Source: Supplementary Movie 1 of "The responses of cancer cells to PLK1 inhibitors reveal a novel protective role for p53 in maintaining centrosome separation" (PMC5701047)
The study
The authors treat human HCT116 colon carcinoma cells, with p53 (p53+/+) or with the TP53 gene deleted (p53-/-), with drugs that inhibit the mitotic kinase PLK1, and compare how the two lines behave, using live imaging among other assays.

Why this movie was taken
It is the untreated control for the p53+/+ line, in a set of four (each line without drug or with 20 nM GSK461364, a PLK1 inhibitor). The legend says both "untreated" and "DMSO" for the controls, so vehicle may be present. DNA is stained with SiR-DNA (far red, shown here in grey), so nuclei and chromosomes are bright. Single panel, 40x objective, 4 optical sections 5 µm apart; how they were combined is not stated. Images were taken every 4 min over 250 time points; this file has 224 frames, so the exact match of frames to time points is unsure. No clock or scale bar is printed.

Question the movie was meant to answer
In p53+/+ cells without the inhibitor, what do the chromosomes do when a cell enters mitosis, how long does mitosis last, and how does it end?

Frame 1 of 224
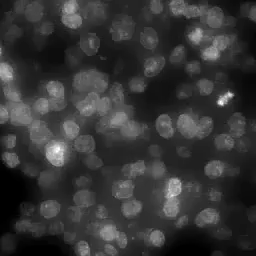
These HCT116 colon carcinoma cells grow in crowded, partly overlapping patches, and nearly all are in interphase: SiR-DNA outlines round to oval nuclei with smooth borders and finely mottled chromatin. The dye binds DNA, so its signal intensifies where chromatin is packed, making chromosome condensation the main readout. The spindle, membranes, PLK1 and p53 are unlabelled.

In a normal division, CDK1–cyclin B drives condensation and nuclear envelope breakdown. PLK1 helps mature the centrosomes, build a bipolar spindle and stabilise kinetochore–microtubule attachments. Once every kinetochore is attached, the spindle checkpoint is satisfied, the APC/C triggers cohesin cleavage, and sister chromatids separate. These cells have p53 and no PLK1 inhibitor, so the movie sets the baseline for alignment, mitotic duration and outcome.

One cell, isolated at the right of the field, is already in mitosis: its DNA forms a short, intensely bright bar with no nuclear outline, most likely a metaphase plate seen edge-on, though very early anaphase is possible. The large bright nucleus in the close-up keeps a rounded outline; it may be condensing toward prophase, but stacked nuclei or higher DNA content could also explain it. The population is therefore cycling asynchronously, and a single frame cannot yet give mitotic timing.

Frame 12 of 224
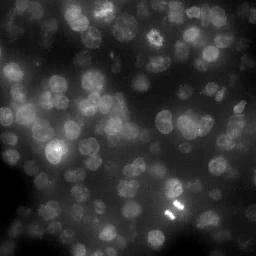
These cells are running through normal mitosis quickly. The isolated bar was a metaphase plate: its sister chromatids split into two parallel masses by frame 5, moved apart, and by frame 12 are dimmer and thicker but still elongated, the fading SiR-DNA reporting early decondensation as CDK1 activity probably falls.

The lower cell of the bright vertical pair gives a first timing. Its nuclear outline is lost by frame 4–5, its chromosomes form a tight plate by frame 8, and the sets separate evenly at frame 11 without visible laggards. At roughly 4 min per frame, that is about 24–28 min from prometaphase to anaphase, so its checkpoint was probably satisfied promptly.

In the upper field, one nucleus condensed, lost its outline by frame 9, and now shows a chromosome ring, probably arranged around the forming spindle and seen end-on. At the top edge, a cell with an unusually broad nucleus at frame 7 has also lost its outline and is still congressing. The large bright nucleus has not advanced, which argues against prophase.

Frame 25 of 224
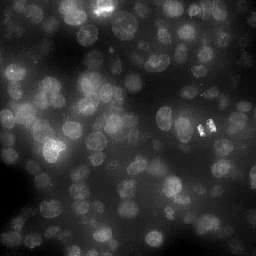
Two more cells complete normal bipolar divisions, while a third is held in mitosis. Beside the large central-right nuclei, one cell condenses its chromatin into threads, and by frame 19 its chromosomes lie loose with no nuclear outline, so the envelope has broken down. They gather by frame 21, form a tight plate by frame 22 and are two even, parallel sets at frame 25. That is roughly 24–28 min from breakdown to anaphase, matching the earlier timing; the plate lasts only about 10 min, so the checkpoint probably clears soon after the last kinetochores attach.

The ring cell splits at frame 15, and its daughters have dimmed and spread by frame 25, as do those of the lower pair, consistent with mitotic exit.

The top-edge cell behaves differently: loose by frame 9, it keeps a bright plate from frame 12 to frame 25 without separating, over an hour in mitosis so far. A mottled arch of DNA stays beside the plate throughout. It could be unaligned chromosomes sustaining the checkpoint, a second arm of an abnormal figure, or an overlapping nucleus. The broad nucleus this cell started from makes extra DNA a plausible reason for the delay. Even without PLK1 inhibitor, mitotic duration therefore varies.

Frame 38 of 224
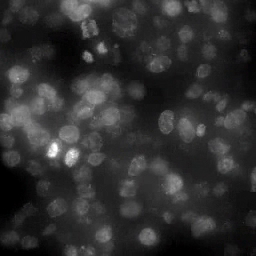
Three more cells go from intact nucleus to anaphase, so rapid bipolar division is the rule so far. The large bright nucleus at lower left was not stalled: its chromatin resolves into threads by frame 27, lies as loose chromosomes without an envelope by 28–29, gathers into a plate by 31–34 and is two even sets at 35. My earlier doubt needs correcting: it was probably in G2 or slow early prophase. Replicated DNA may add to its strong signal, but its daughters stay much brighter than their neighbours, so heavier dye loading or extra DNA probably contributes. By frame 38 these daughters are broadening, consistent with decondensation.

Two neighbouring cells near the top condense almost together, perhaps as sisters. The lower passes from a plate to an end-on ring and has separated its chromatids at 37–38, while the upper, a plate at 36, is just splitting into parallel sets. All three take about 24–28 min from envelope breakdown to anaphase, with no obvious laggards or bridges, as expected when PLK1 activity supports prompt kinetochore attachment.

The delayed top-edge cell loses its sharp plate outline at frame 27, by either separating or tilting, and then slides out of view, so its outcome is unknown after at least 70 min in mitosis.

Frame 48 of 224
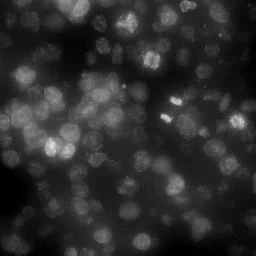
Four more cells enter mitosis almost together, and one finishes. The isolated cell right of centre has threaded chromatin inside a nuclear outline indented on one side at frame 40, consistent with late prophase. Its envelope is gone by 41, its chromosomes form a plate by 43–44, and two compact, even sets have parted by 47. Breakdown to anaphase again takes about 24 min, with no obvious laggards.

Above it, a neighbour loses its envelope by 42–43 and arranges its chromosomes in a ring, which looks narrow at 46 and open again at 48, so the spindle is probably tilting or rotating. A cell near the right edge has intact chromatin at 43–44, loose chromosomes by 45 and a broad band by 47, so it is already congressing.

The very large nucleus near the top, about twice the area of a large neighbour, is more unusual: its envelope breaks down at about frame 42, and its chromosomes form a broad, roughly three-armed figure from 47. Its size suggests extra DNA and its shape a possible multipolar spindle, but it may simply still be congressing.

The upper of the two near-synchronous cells completes separation by 39–40, and its daughters have dimmed by 43, consistent with rapid decondensation.

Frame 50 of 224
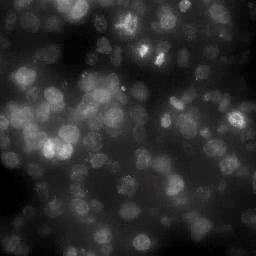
The cell with the chromosome ring satisfies its checkpoint and divides. Its sister chromatids are still together at frame 48, stand well apart as two compact sets by 49, and move only slightly farther by 50. The fast phase therefore fits within about 4 min, as expected when separase cuts cohesin almost simultaneously on all chromosomes. Breakdown to anaphase took about 25 min, with no clear laggards. The sets part sideways although the ring looked end-on, so the spindle probably swung toward the imaging plane, supporting the earlier idea that it was rotating.

The isolated cell is exiting mitosis: its daughters' chromatin dims and broadens, and the two masses turn relative to each other, probably as the daughters reshape after cytokinesis, which is not labelled.

Near the right edge, loose chromosomes gather into a broad band and then a ring, consistent with congression on a tilting spindle. The very large cell keeps its three-armed figure, now sharper, strengthening the case for a multipolar spindle, though spindle poles are not visible.

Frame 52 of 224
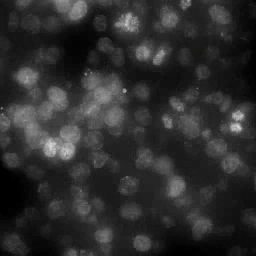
The cell near the right edge now passes its checkpoint and enters anaphase. Its chromosomes still form a closed ring at frame 51, but by 52 they are two compact, similar-sized sets with a clear gap and no obvious laggard or bridge. Cohesin cleavage and poleward movement therefore again fit within about 4 min, roughly 28 min after its chromosomes came loose at frame 45. As before, a ring seen roughly end-on gives sets that part sideways, so the spindle probably swung toward the imaging plane just before or during anaphase.

The daughters of the earlier ring cell broaden and dim, one rounding up while the other stays bar-shaped. This fits telophase decondensation as CDK1 substrates are dephosphorylated.

The very large cell remains undivided, about 40 min after envelope breakdown. A bright bar and a side arm still meet at a junction, with a mottled sheet of chromosomes filling one angle. That is what plates sharing a junction in a three-poled spindle could look like when one is tilted toward the viewer, although slow congression of many chromosomes is not excluded. Its checkpoint is probably still active.

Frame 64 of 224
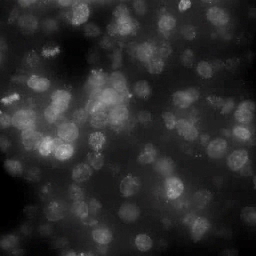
The very large cell near the top finally enters anaphase, and it splits three ways rather than two. Its three-armed figure becomes a broad mass by frame 56–57, opens at 58, and at 59 is three separate chromosome masses of unequal size, the largest at least twice the next. That is about 65–70 min after envelope breakdown, more than twice its neighbours' time. Three masses make a multipolar spindle the likeliest cause, though spindle poles are unlabelled. In other cancer lines multipolar divisions likewise have a long metaphase and share out chromosomes unevenly (PMC2289843). By 60 the masses lie together again as a dense core with three projections, and from 61 to 64 they dim as overlapping lobes. The masses may have been drawn back together by a failed cleavage, or may now overlap in depth.

Other cells keep to the usual route. At the left edge, loose chromosomes at 58 become a tight plate by 60, still undivided at 64. Farther up, another cell congresses from a loose arc to a plate between 62 and 64. Below the central cluster, a nucleus condenses into threads at 63–64, in late prophase or prometaphase.

The daughters of the recent divisions, including the right-edge pair, have broadened into smoother nuclei as chromatin decondenses.

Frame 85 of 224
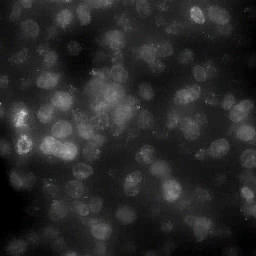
Normal bipolar mitosis continues: four cells separate their chromatids, and two more enter mitosis. The left-edge plate, still intact at frame 64, is two parallel sets at 65, about 20 min after the plate formed and 28 min after its chromosomes came loose, so it was not delayed. Farther up, a plate seen edge-on turns into an end-on ring by 66 and two sets by 70, again suggesting spindle rotation. The threaded nucleus below the central cluster becomes a ring at 66–68 and two sets at 69, about 20–24 min from threads to anaphase. A bright cell near the top is condensed at 65 and divides by 72. All these daughters then dim, consistent with decondensation.

At the left, two neighbouring nuclei still have outlines at 81; by 85 one has a chromosome ring and the other an irregular condensed mass. Envelope breakdown and early congression thus fit within about 16 min. Their near-synchrony could mean they are sisters.

The very large cell's three chromosome masses have become dim, overlapping lobes, one broad mass with a fainter one beside it. Whether they lie in separate daughters or in one multilobed nucleus stays unresolved, because cytokinesis is unlabelled. In other colorectal cancer lines, cells that segregate in several directions often fail cytokinesis (PMC2719800).

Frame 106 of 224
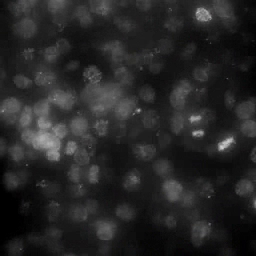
Six more cells complete two-way divisions, with no obvious laggards or bridges, so bipolar mitosis remains the norm. The left-hand neighbours separate in turn: the irregular mass is two sets by frame 89, while the ring becomes a plate and splits by 92. They entered almost together but cleared their checkpoints individually.

Beside the bright pair, a round nucleus is intact at 95, a plate at 99 and two sets by 103. One nucleus of the pair goes from mottled to plate to two sets over the same frames, so condensation, alignment and cohesin cleavage fit within about 32 min. The cell below the cluster divides by 99, and a threaded right-hand nucleus by 106. Earlier daughters dim and broaden, consistent with mitotic exit.

Another right-hand cell goes from loose chromosomes at 103 to a plate at 106, while a nucleus above the central cluster is now speckled, probably in prophase. The bright top nucleus keeps its outline for over 80 min but coarsens, perhaps in late G2 or early prophase.

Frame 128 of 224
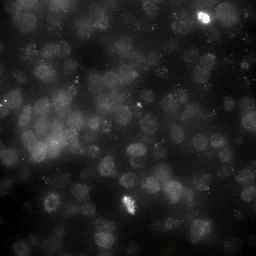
Bipolar mitosis keeps running on schedule, but one cell probably dies. At least seven cells separate their chromatids. The speckled nucleus above the central cluster is a plate by frame 110 and two sets from 111–112, so prophase to anaphase takes only about 20–25 min. Two central neighbours condense together, lie as loose chromosomes at 113 and are paired sets at 119–120, then dim and round up as chromatin decondenses. The upper one passes through a three-cornered ring at 116–117 yet splits two ways, so outline alone is a poor guide to spindle polarity; the very large cell's case rests on its three separated masses. Farther down, a nucleus intact at 121 is threaded at 123 and a dense plate by 126–128, while a left-hand cell shows a prometaphase ring.

My late-G2 or prophase reading of the bright top nucleus now looks wrong: it shrinks from frame 107 and collapses into smooth, intensely bright globules by about 115–120, with no plate and no paired sets, suggesting apoptotic pyknosis, although death during mitosis remains possible. The cause, including any p53 role, is not visible.

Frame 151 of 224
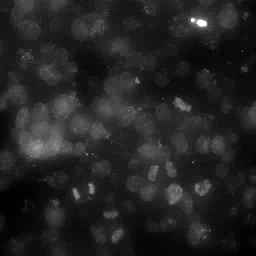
Bipolar mitosis stays the rule: four cells complete chromatid separation. The dense central plate at frame 128 becomes two even sets by 132, whose chromatin dims and rounds by 139, consistent with mitotic exit. Above the bright nucleus, a cell speckled at 136 has loose chromosomes at 139, a plate at 143 and distant sets at 147, about 32 min from loose chromosomes to anaphase. Two lower cells divide by 147 and 151. The later one goes from threaded chromatin at 143 to separated sets within 32 min; small specks beside its sets could be chromosome fragments or debris.

On the right, one cell forms a plate by 151 and another is condensed, in prophase or prometaphase. The earlier left-hand ring compacts by 132, then blurs, so its outcome is unclear.

The bright top globules persist for about 90 min more, shedding a smaller one without decondensing. This favours fragmentation of a dying nucleus over mitosis, though the trigger remains unknown.

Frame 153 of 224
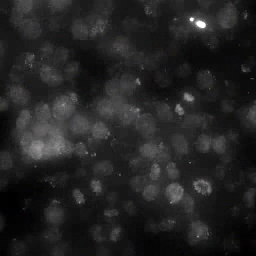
The right-hand cell satisfies its spindle checkpoint: the chromosomes form a single thick plate at frame 151, are two compact sets by 152 and stand slightly farther apart by 153. The sets part perpendicular to the plate, as expected when a bipolar spindle pulls sisters to opposite poles after separase cuts cohesin. Most of the movement again fits within about 4 min, with no obvious lagging chromosome or bridge.

The condensed cell lower on the right can now be placed in prometaphase. Its chromosomes form a knobbly band at 152 and an open rosette at 153, so the envelope is gone and they are probably congressing around a spindle that tilts toward end-on view. Its bright neighbour keeps a round outline and has not entered mitosis.

The recently separated sets lower in the field dim and broaden, consistent with decondensation. Specks beside the leftmost pair are no longer distinct, leaving their identity open. The dying cell's globules persist unchanged.

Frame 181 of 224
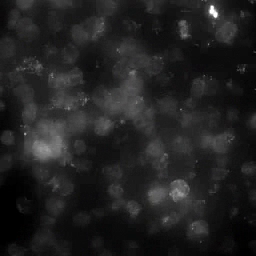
Four cells divide in two and a fifth aligns its chromosomes, so the untreated p53+/+ routine holds. The right-hand rosette is two compact sets by frame 157–158, about 28–32 min after its envelope broke down, so its checkpoint was satisfied without delay; by 162 its daughters have dimmed and broadened.

Above the left cluster, chromosomes loose at 157–158 form a plate by 160–162, split at 163 and stand as two parallel bars well apart by 164–165. A bright body beside the plate looks like an unaligned chromosome, but it was already there before this nucleus condensed, so it is more likely DNA debris. It lies against one of the sets as they part. Next to this cell, a fainter plate becomes two bars at 165–166. By 167 the sets of both cells have dimmed, consistent with rapid mitotic exit.

At the cluster's outer edge, a plate at 172 becomes two sets by 175. By 181 the outer daughter is a smooth, round nucleus, so chromatin decondensed within about 25 min. Nearby specks could be lost chromatin or debris.

Below the dying cell, chromosomes loose at 178 form a plate by 181. The pyknotic globules stay condensed, supporting death. The bright lower nucleus coarsens but keeps its outline, so it has not visibly entered mitosis.

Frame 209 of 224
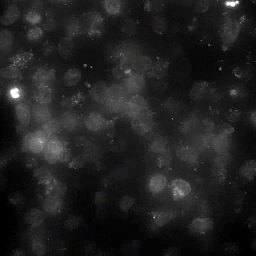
A second cell probably dies here, while four others divide normally. At the left edge, a nucleus brightens and turns coarsely mottled from frame 186 to 195, which on its own could pass for prophase. By 200, however, its chromatin has gathered into intense, uneven clumps, by 204 it is one dense ball, and by 209 a smaller two-lobed body. No plate or chromatid separation appears, so apoptotic condensation is likeliest, with death during mitosis as the alternative. Collapse takes roughly an hour; the trigger, and any part played by p53, remain hidden.

The bar below the first dying cell was a metaphase plate: it is two parallel sets by 186. A right-hand cell goes from a knobbly prometaphase mass at 190 to paired sets by 195, and a bottom-edge cell separates by 200. At upper left, a chromosome ring at 200 is an edge-on plate at 204, and by 209 two rounded daughter nuclei are decondensing, so alignment to mitotic exit fits within about 36 min. The bright lower nucleus still keeps its outline.

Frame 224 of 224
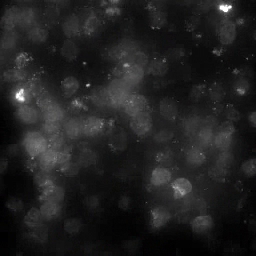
The movie ends with most cells in interphase, one cell late in a slow mitosis, and the dying left-edge cell breaking up its nucleus further. Its two-lobed chromatin becomes a jagged cluster of intense clumps by frame 217 and stays condensed to 224, with no plate or paired sets. This strengthens the apoptotic reading, though caspase activity is not shown. The first dying cell's globules also persist.

The upper-left daughters have dimmed and broadened, consistent with G1 decondensation. The bright lower nucleus still keeps its outline and has not visibly entered mitosis.

At the top edge, a cell whose envelope broke down at about frame 207 stays condensed for about an hour, its chromosomes forming a bright bar or curved band with extra DNA beside it. At 223–224 they break into separate patches, so it probably enters anaphase at last. The field edge hides how many sets there are. Together with the first top-edge cell and the very large one, this makes three slow mitoses without inhibitor.

Overall, untreated p53+/+ cells usually align their chromosomes, reach anaphase about 20–32 min after envelope breakdown and form two daughters. Exceptions are these three slow cells, one of which separates into three masses, and two probable deaths.

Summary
Over about 15 h (at roughly 4 min per frame), these p53+/+ HCT116 cells cycle asynchronously, and a few are in mitosis at most times. SiR-DNA follows the chromosomes. Chromatin condenses into threads, the nuclear outline disappears, and loose chromosomes gather into a ring or plate. Sister chromatids then separate as two compact sets, which dim and broaden within about 20–40 min as chromatin decondenses. The whole field also fades slowly, by about 40% over the movie, so only fast dimming is read as decondensation. CDK1, PLK1 and the spindle checkpoint are known to drive these steps; none is labelled here.

The first plate splits at frame 5 (about 15 min), and clear two-way divisions continue until frame 206 (nearly 14 h). Chromatid separation often falls between consecutive frames, as expected from abrupt cohesin cleavage. Three cells stay in mitosis for an hour or more: one at the top edge (frames 9–27), a very large cell (frames 42–59), and another at the top edge (frames 207–223). The very large cell separates into three unequal chromosome masses at frames 58–59. Two nuclei collapse, probably dying, between frames 106 and 128 (7–8.5 h) and between 186 and 209 (12–14 h).

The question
The movie answers clearly for typical cells and partly for rare outcomes. Chromosomes condense, congress to a single plate and separate into two similar-sized sets, usually without obvious laggards or bridges. Envelope breakdown to anaphase usually takes about 20–32 min, most often 24–28 min, close to the 23 ± 6 min from cell rounding to anaphase reported for HCT116 (PMC2719800). Mitosis typically ends in two daughter nuclei. Good examples are frames 41–48, 45–53, 83–92 and 199–209.

The timings are estimates, because breakdown is inferred from the lost nuclear outline and frame-to-time matching is uncertain. Overlap and sparse optical sections could hide small errors. Cytokinesis is unlabelled, and this control alone cannot show what p53 or PLK1 contributes.

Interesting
1. The very large cell holds a three-armed chromosome figure (frames 47–54), separates into three masses (58–59), then blurs into lobes. Its nucleus has about twice the area of a large neighbour, so extra genome copies and centrosomes probably built a multipolar spindle. In other work 29% of binucleated HCT116 cells divided multipolarly (PMC3208627), and multipolar mitoses had a long metaphase (PMC2289843). The first slow top-edge cell also began with a very large nucleus. Confidence is moderate to high for three-way separation, and low for how many daughters resulted. Label centrosomes, tubulin and membrane, and track the progeny.

2. Two nuclei collapse into intense clumps without plates, and the first one's globules persist for hours. Apoptosis is likely; its cause is unknown. In other cells SiR-DNA has caused DNA damage and G2 delay even when mitotic duration looked normal (PMC5962532), so p53 activation is one guess. Test with a caspase reporter, γH2AX and p21 staining, less dye or light, and the p53-/- control.

3. Chromosome rings seen end-on often become sets that part sideways (frames 48–52, 66–70), suggesting that spindles turn toward the substrate plane before anaphase. Confidence is moderate; cell tilting could contribute. Test with finer optical sectioning of labelled tubulin and cortex, then perturb dynein or NuMA.

